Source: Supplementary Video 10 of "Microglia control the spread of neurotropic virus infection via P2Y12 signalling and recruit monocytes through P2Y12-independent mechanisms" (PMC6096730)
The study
The authors use genetically modified strains of pseudorabies virus, a neurotropic herpesvirus, in mice and in mouse brain cell cultures to ask how microglia respond to infected cells, and whether purinergic receptors on microglia matter in this.

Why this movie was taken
It shows the wild type condition, to be compared with microglia lacking the purinergic receptors P2X7 or P2Y12, which are shown in a separate movie. Wild type mouse microglia were seeded onto a mouse astroglial culture infected with the virus strain PRV-Bartha-Dup-Green (BDG). Grey is phase contrast and shows all cells; green is GFP whose expression is started by the virus, so it marks infected cells and is not a label for microglia. No label in the frames says which of the grey cells are microglia. Single panel; phase-contrast and fluorescent images recorded every 10 min; printed clock from 0 h to 24 h. Scale bar 20 µm.

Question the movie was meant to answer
How do wild type microglia behave towards virus-infected cells over about a day, and what, if anything, happens to the infected cells?

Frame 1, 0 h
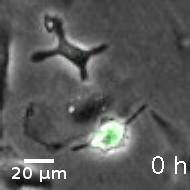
The culture is a flat sheet of mouse astroglia carrying a herpesvirus infection, with wild type microglia added on top. Microglia survey their surroundings with motile processes. In other work, P2Y12 senses ADP and steers those processes toward damaged cells, while P2X7 responds only to high extracellular ATP (PMC7290360). Infected cells may release such nucleotides, so this recording sets the wild type baseline: do microglia find an infected cell, and does it survive their contact?

One cell is already well into viral gene expression, since its body is filled with virus-driven GFP. It has pulled up into a thick, phase-bright body about 20 µm across, unlike the thin astroglia around it. Such rounding is common in herpesvirus infection as the cytoskeleton and adhesions fail, though GFP alone does not give the stage of infection or show that the cell is dying.

The likeliest microglial cell lies right beside it: a thin, flat cell whose phase-dark body sits within about 20 µm, with a curved ruffle on its far flank. In the companion knockout recording, a cell of this same form captures an infected cell. About 30 µm from the infected cell, a compact, phase-dark cell extends four stout processes; that shape alone does not identify it. Thin dark processes and a ruffled margin border the infected cell and could be its own retracting extensions or another cell's membrane.

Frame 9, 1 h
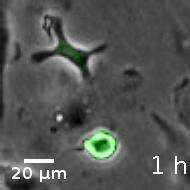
The four-process cell is now expressing viral genes: faint, diffuse GFP is present by the 10-minute image and roughly doubles over the hour, apart from brief single-image dips. Signal spread evenly through the body suggests its own infection rather than engulfed fluorescent debris. It is therefore best read as a second infected target, although infection does not by itself rule out a microglial identity. Its arms barely move.

The brightly infected cell is losing its anchorage. It goes from spindle-shaped with a ruffling margin to nearly round, then loses one of its two thin processes and shifts about 8 µm toward the side where a thinner one remains. This fits those processes being its own; failing adhesions and cortical contraction probably drive the rounding. It keeps its GFP, so its membrane is probably still intact.

The flat, dark-bodied cell between the two infected cells, the likely microglial cell, is patrolling. Curved ruffles appear and vanish on either side within tens of minutes, probably its lamella sweeping the surroundings. No lasting contact or engulfment is visible yet.

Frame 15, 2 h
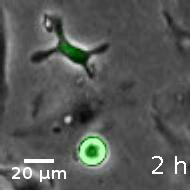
The brightly infected cell has finished rounding up: its last thin process goes early in the hour, leaving a nearly spherical body about 20 µm across. It rocks back and forth by several micrometres, so it is probably held by only weak adhesions. Its even outline and retained GFP suggest that its membrane still holds. An irregular dark structure meets its lower flank midway through, and a small flap remains there afterwards, either its own retracting membrane or a first probing contact by another cell.

The four-process infected cell keeps its GFP, with no clear rise beyond fluctuation. Its body stays put while membrane folds remodel at two tips.

The flat cell remains spread nearby. Facing curved ruffles, one about 45-50 µm from its body, briefly meet and then vanish within about 10 min. If the nearer ruffle is its own edge, the likely microglial cell is sweeping an area several times wider than its dark body, and the facing ruffle belongs to a neighbour. No engulfment is visible.

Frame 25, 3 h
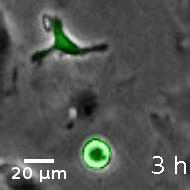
The four-armed infected cell is losing its grip on the culture, as the round one did earlier. The arm facing the flat cell thins and is pulled in within about 20-30 minutes, and the body then slides toward the upper arm while the arm on the right lengthens. This is probably a failed adhesion, with contraction drawing the cell toward its remaining anchors, though ordinary repositioning would look similar. GFP ends the hour stronger and now reaches two arms. It dimmed just beforehand, so rising viral expression needs confirming.

The round infected cell bulges on one side for a single time point, then recovers. Its flank flap has gone, which argues against lasting contact there. Retained GFP suggests that its membrane still holds.

The flat cell keeps ruffling on alternating sides; one broad ruffle folds back within about 40 minutes, passing near the round cell without holding on. Its dark body drifts a few micrometres away, accompanied by a bright droplet that is probably inside it. No engulfment is visible.

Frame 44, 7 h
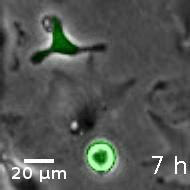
The round infected cell is holding in a stable state rather than progressing to lysis: over these roughly three hours it stays nearly spherical, keeps its GFP and shifts only about 3-4 µm overall, so its membrane is probably still intact. Small folds appear repeatedly along its outer flank, on the side away from the flat cell's dark body, from 4 h to late 6 h and are gone by 7 h. They could be brief probing by a neighbour's ruffles or the cell's own membrane. No cup forms around it.

The three-armed infected cell has stopped sliding and keeps its remaining anchors. Its GFP shows single-image dips around 4-5 h but stays level on average, so viral expression is sustained here without a measurable rise.

The flat cell's dark body reverses its earlier drift, creeping roughly 9 µm toward the round cell with its droplet alongside. At about 3 µm per hour, this is weak evidence for attraction and could be ordinary repositioning. Transient ruffles continue elsewhere without any lasting capture.

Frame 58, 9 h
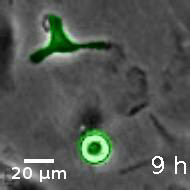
The round infected cell has now been brought against the flat cell. For most of the interval it only jitters by a few micrometres, while a neighbour's thin edge reaches its outer flank. Then, between two images 10 minutes apart, it jumps about 13 µm, leaving that edge behind, and comes to rest against the flat cell's nearly stationary dark body. This is far faster than its earlier drift and suggests that it was pulled, probably by the flat cell's membrane as cortical actin flows inward. Release of a last adhesion could also explain the jump, and no phagocytic cup is resolved. It keeps its GFP, so there is no sign of lysis.

The flat cell's ruffles trace a broad arc on one flank, then the opposite flank, then the first again, supporting one very broad, patrolling lamella around the dark body. That strengthens the microglial reading, though not conclusively.

The three-armed cell stays anchored, and its GFP rises by about half to fill most of its slender arm, so viral expression is still climbing.

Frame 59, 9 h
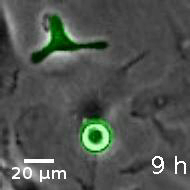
The flat cell now appears to be carrying the round infected cell with it. Before the clock leaves 9 h, its dark body, the droplet beside it and the infected sphere all move about 5-7 µm in the same direction, toward the three-armed cell, with little change in their spacing. The three-armed cell holds its position, so this is real movement. It weakens my earlier alternative that release of a last adhesion moved the sphere by itself, and favours physical attachment, probably through adhesive contact or partial wrapping by the flat cell's membrane. A shared shift of the underlying astroglia remains possible.

Ruffles now lie on both flanks and ahead of the dark body, consistent with a broad lamella whose actin activity could drive this migration. Faint strands trail behind the sphere, possibly stretched membrane.

The sphere keeps its round outline and GFP, so it shows no sign of lysis. No closed phagosome is resolved, though the bright halo could hide a thin cup.

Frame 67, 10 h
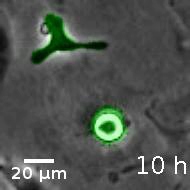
The infected sphere stays in contact with the flat cell and is now being swung about as well as carried. For the first part of the hour it moves only about 2-3 µm. It then shifts about 7 µm sideways in one 10-minute step, with the dark body moving the same way, and is back past its starting place 10 minutes later. In the last step it swings another 8 µm around the dark body, which ends up beside it, partly hidden. In all it crosses about 17 µm in those last 20 minutes. My "carrying" account at fixed spacing holds only for the first of these shifts; overall, the sphere is more likely being handled on the surface of a mobile lamella, with actin flow pulling at its contact.

A small dark knob appears on the sphere's free flank mid-interval and persists, turning around it in the same direction as the dark body. It could be a gripping membrane fold, adherent debris or the infected cell's own bleb, and its turning suggests that the sphere rolls or pivots. GFP and a round outline persist, so lysis is not evident, and no engulfing cup is resolved.

The three-armed cell stays anchored, with its upper arm tip broadening toward a small ring-shaped membrane structure.

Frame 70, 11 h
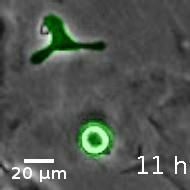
The infected sphere keeps being moved around the flat cell's dark body, probably through a tether. It steps about 8 µm, slips back 3-4 µm, then advances another 7 µm, ending about 12 µm from its start in roughly half an hour. The dark body stays almost in place, and so does the three-armed cell, so this is not drift of the whole culture.

The dark knob turns with the sphere, mostly in the first step, and stays roughly opposite the dark body. One face of the sphere therefore probably remains held, so I now favour pivoting on a persistent contact over free rolling. The stop-start motion suggests repeated pulling and slipping as the lamella's actin flows, though fluid movement acting on a loosely attached cell could add to it. The knob remains attached, so a passing ruffle is unlikely, but debris or a bleb are both possible.

GFP and the round outline persist, so this handling has not visibly broken the infected cell's membrane. No engulfing cup is resolved.

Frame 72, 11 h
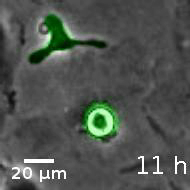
The infected sphere is being drawn up against, and apparently over, the flat cell's dark body. It moves about 5 µm, then nearly 9 µm in the next 10 minutes, while the dark body first creeps a few micrometres ahead and then becomes mostly hidden behind the sphere. Inward actin flow at their contact could pull the sphere in this way, but overlap alone does not show engulfment, and its halo could conceal a thin cup.

The knob shifts around the sphere toward the trailing side. A second dark fold on the opposite flank stays nearly in place as the sphere advances past it, probably as membrane of the flat cell or a neighbour. The two do not turn together, so my pivoting account looks too simple.

A ruffle appears beside the three-armed cell and is gone 10 minutes later, perhaps a brief probe without capture. That cell stays anchored, its right arm bending slightly. Both infected cells keep their GFP, with no sign of lysis.

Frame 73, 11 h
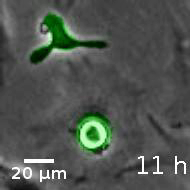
The infected sphere is still being hauled across the culture, now away from the three-armed cell. It travels about 9 µm in one step while that cell stays in place. A dark, partly hidden zone now borders its trailing side, with faint strands fanning out behind. This is probably the flat cell's body, still in contact, with stretched membrane or retraction fibres around it. The two cells may therefore be moving together again as the lamella shifts, though a loosely attached sphere sliding over that cell would look similar.

The knob keeps its position on the sphere, so this step is mostly translation rather than rolling. The opposite fold also moves about 6 µm and stays at the sphere's flank. That weakens my view that it was a stationary neighbour's membrane; it may be attached to the sphere or belong to the cell handling it.

GFP and the round outline persist, so there is no sign of lysis, and no engulfing cup is resolved.

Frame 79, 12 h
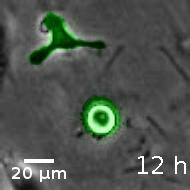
The infected sphere stays in the grip of something contractile, but its movement is not one-way. It jitters back and forth by about 3-5 µm per time point for roughly 40 minutes, then travels about 10 µm toward the three-armed cell in the last 20. That largely reverses the previous haul and brings it over the dark zone that bordered that side, so the flat cell's body may now lie hidden beneath it. Competing pulls from a remodelling lamella would explain this, though a loosely held sphere buffeted by fluid remains possible.

The knob slides around the sphere's underside, whereas the opposite fold is left behind in the final advance. This favours the fold being outside membrane rather than part of the sphere, restoring my earlier view.

New ruffles appear beyond the sphere's other flank. Others briefly approach the tip of the three-armed cell's right arm, without lasting capture. Both infected cells retain GFP; neither lysis nor engulfment is resolved.

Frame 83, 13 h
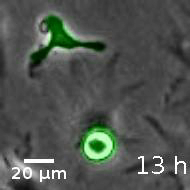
The infected sphere is still being tugged back and forth, now with its largest single jump so far. It moves about 8 µm away from the three-armed cell, recoils about 5 µm and pauses, then shifts nearly 14 µm in the last 10 minutes. That jump uncovers a dark zone on its trailing side, probably the flat cell's body, supporting my guess that it lay beneath the sphere. A contact pulled and released by the lamella's actin flow would fit, as would sudden slippage or fluid pushing a loosely attached cell.

A curved ruffle about 25 µm off the sphere's flank appears just before the jump and then vanishes, but the sphere does not move toward it, so direct pulling by that ruffle is doubtful.

A dark, GFP-negative flap now meets the three-armed cell's lower arm tip. It could be another cell's probe or the arm's own thin membrane; the cell stays anchored.

Both infected cells keep GFP; neither lysis nor engulfment is resolved.

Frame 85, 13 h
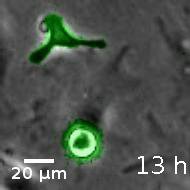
The infected sphere is being swung around the flat cell's probable body rather than hauled away from it. It moves sideways about 7 µm and then another 4 µm in the same direction, while the dark zone beside it shifts only 2-3 µm and stays in contact. A contact dragged by lamellar actin flow would explain this, although passive rolling of a weakly attached cell would look similar.

The sphere's bright phase ring narrows while its GFP rim broadens. It has probably been lifted or tilted out of focus, perhaps onto the lamella; a spreading membrane skirt or early wrapping is possible but not resolved. The knob on its flank is no longer visible, so it may have turned out of view or detached.

The dark flap at the three-armed cell's lower tip disappears within one time point and leaves a smooth, rounded end, so it was no lasting capture. New ruffles form beyond that cell's right arm without holding it. Both infected cells retain GFP, with no sign of lysis.

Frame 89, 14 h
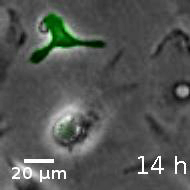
The round infected cell has finally failed: it loses about nine-tenths of its GFP within 20 minutes, which is too fast for reduced viral expression and suggests that its membrane has ruptured and cytosol is escaping. It first shrinks, already with about half its GFP, and pushes out a GFP-filled bleb about 10 µm wide toward the dark zone I took for the flat cell's body. Ten minutes later the bleb is gone and the main body is dimmer and granular. The three-armed cell keeps its GFP and anchorage, so imaging cannot explain the loss.

The flat cell may now be engulfing what remains. The residual GFP retreats from the edge, leaving a GFP-negative rim, then lies to one side of a larger, dark, granular mass with a small projection. That could be microglial cytoplasm around the remnant, with phagosomal acidification quenching GFP further, but collapsed debris is also possible and no closed phagosome is resolved. Contact preceded rupture, yet whether handling caused it, or the infection did, remains open.

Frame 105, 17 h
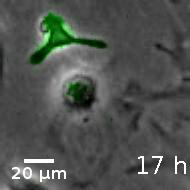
The remnant of the ruptured cell is now probably inside a living microglial cell, which carries it toward the second infected cell. The residual GFP gathers into coarse clumps about 12-16 µm across, and within about 30 minutes a GFP-negative, granular rim with a thick dark crescent surrounds it in a compact body of roughly 20 µm. That body moves some 15 µm in the first 20 minutes, then in irregular steps of about 2-8 µm, some of them backward, before veering sideways near the three-armed cell. In all it gains about 30 µm in two and a half hours. Collapsed debris would hardly travel this way on its own, so engulfment is now favoured, although phase contrast cannot resolve a closed phagosome.

A small dark particle follows 10-20 µm behind, probably carried on the same thin lamella. The clumped GFP persists for hours, so my suggestion of acid quenching gains no support; digestion, if under way, is slow.

The three-armed cell stays anchored and GFP-filled. Ruffles come and go beside its arms, but none holds on; the approach could be pursuit of released signals or ordinary patrolling.

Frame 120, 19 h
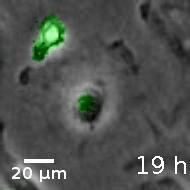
The second infected cell is now failing at its adhesions, much as the first did before it ruptured. Its three arms hold for most of the interval. Then the right arm shortens and is gone within about 20 minutes, leaving a two-lobed body, and about 40 minutes later this pulls up into a thick, phase-bright mass with a knobbly margin and one short lower arm left. Loss of adhesions with cortical contraction, probably late in infection, would explain this. GFP persists, so the cell shows no sign of rupture yet.

Dark, GFP-negative folds meet the tips of the right and lower arms shortly before this, and a thin strand briefly extends from the shrinking right arm. A microglial lamella may therefore be pulling on it, but the strand could be a retraction fibre.

The remnant-carrying cell lingers nearby without its body touching this cell, then moves about 12 µm away as rounding proceeds, so my pursuit idea weakens. Its body becomes narrower, while the GFP it retains grows brighter and more even rather than fading, so digestion is still undemonstrated. Folds some 30-40 µm away partly ring it, consistent with its broad lamella.

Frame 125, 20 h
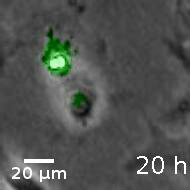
The second infected cell is now probably being reeled in by the remnant-carrying microglial cell, much as the first was. Its lower arm retracts within about 20 minutes, leaving a compact body. Over the next 30 minutes that body travels about 20 µm toward the microglial cell, slowly at first and then in steps of roughly 9 and 6 µm. The microglial body first shifts away, then returns about 10 µm, so their centres close from about 54 to 34 µm.

Dark strands lie between them as the movement starts, and a fold meets the infected cell's far side before its second large step. The infected cell's front is smooth while GFP-filled tails trail behind, as expected if a lamella pulls it against remaining adhesions; recoil after arm loss is less likely to act in this direction. My earlier focus on body contact was too narrow, since the broad lamella may capture at a distance.

The infected cell keeps strong GFP, with no sign of rupture. Engulfment is not resolved.

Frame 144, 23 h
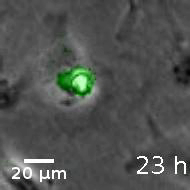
The microglial cell has now brought the second infected cell right up against the remnant it already carries, repeating how it handled the first. Early in the interval, the infected cell rounds up and the gap between the centres of the cell and the remnant closes from about 32 to 12 µm. Its last GFP-filled tail is left behind as it is drawn in, and pinches off as a faint speck by about 22 h, so it sheds a piece of itself but is not emptied. The spacing then holds for roughly two hours while the infected cell swings from one end of the remnant to its side. A persistent contact, with the lamella's actin flow turning the pair, would explain this.

The compact dark microglial body breaks up into thinner dark patches beside a granular, curved-edged sheet, so the cell is probably spreading around both. The shed speck stays on that sheet behind the pair.

The second cell keeps strong GFP and a round outline, so capture has not yet led to rupture, and no closed phagosome is resolved. The remnant's GFP looks smoother and brighter, perhaps from its neighbour's glow, leaving digestion unsupported.

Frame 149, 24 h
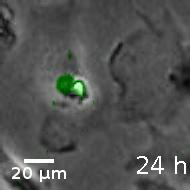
The second infected cell has now collapsed in the microglial cell's grip, probably by rupture, repeating the fate of the first. It stays round and GFP-filled at first, then within one 10-minute step loses most of its GFP and collapses from about 18 µm to a core roughly 10 µm wide with a dark, ragged margin. Cytosol escaping through a failed membrane is the likeliest cause, since the adjacent older remnant keeps its GFP. No bleb is caught this time.

The new remnant then stays beside the old one, with its GFP confined to a bright core, so the pair is probably held by or inside the same cell; no closed phagosome is resolved. The old remnant remains smooth and GFP-filled without its bright neighbour, so I was probably wrong to blame glow, and digestion is still not evident.

Broad curved ruffles 20-40 µm away suggest that the microglial lamella remains active, if they belong to it. Both infected cells collapsed after hours of contact, but late infection alone could have killed them.

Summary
Virus-driven GFP marks two cells in which the virus is expressing genes. The first rounds up by 2 h as its adhesions fail, yet keeps its GFP for about 12 hours. The second shows faint GFP by the 10-minute image, brightens roughly tenfold by about 17 h and stays anchored until about 19 h. A very broad, thin cell with a dark body, probably a microglial cell, sweeps the culture with ruffling lamellae. At 9 h the first cell jumps about 13 µm in 10 minutes to lie against it, then is repeatedly shifted and swung, probably by contractile actin flow at the contact. At 14 h that cell blebs and loses about nine-tenths of its GFP within 20 minutes, consistent with membrane rupture. A moving cell body then carries the remnant, so engulfment is likely. The second cell rounds at 19-20 h, moves toward the carrier in steps, leaves a GFP-filled tail behind, is held against the remnant from about 21 h, and collapses near 24 h. Both GFP-positive remnants end up side by side, probably in or on the same cell.

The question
Partly answered. The likely microglial cell contacts two infected cells in turn, appears to pull them in while they still hold GFP, and retains their remnants after collapse. The best evidence is the jump into contact at 9 h, the handling at 10-13 h, the abrupt GFP loss beside a granular mass at 14 h, and the paired remnants at 24 h. Microglia are unlabelled and no closed phagosome is resolved, so identity and engulfment are inferred. The companion knockout movie supports the identity: a P2X7-deficient cell of the same flat, dark-bodied form draws in an infected cell and keeps it until its GFP is lost. In the P2Y12-deficient panel no capture is seen over 12 h while GFP in nearby infected cells keeps rising. Those infected cells stay spread and never round, however, and each genotype is one field, so the receptor effect cannot be judged from these movies alone. Both collapses followed hours of contact, but late infection could have caused them. Two events in one field cannot show preference for infected cells.

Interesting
1. Infected cells appear to be moved before they rupture, the second from over 30 µm away. In the P2X7-deficient panel an infected cell likewise moves about 27 µm toward the flat cell's body in 10 minutes. The lamella may capture living infected cells, not only debris. I am moderately confident. Membrane-labelled microglia and local actin or myosin inhibition would test it.

2. Both cells collapse suddenly, about 5 hours after contact in the first and about 4 after being drawn in for the second; the P2X7-deficient panel shows the same abrupt loss about 9 hours after capture. In other work, microglia can kill viable neurons by engulfing them (PMC3481398), so microglia might cause or hasten death, or contact might merely precede viral lysis. I am unsure. Compare time to rupture with and without microglia in many cells, using a membrane-impermeant dye to time membrane failure.

3. The first remnant keeps its residual GFP for about 10 hours, first clumped and later smooth and brighter. Digestion or acidification may be slow, or the remnant may not be fully enclosed. Persistence is clear, its cause is not. A pH-sensitive reporter with a lysosomal marker would separate these, and labelling the engulfed contents would show how fast they are cleared.

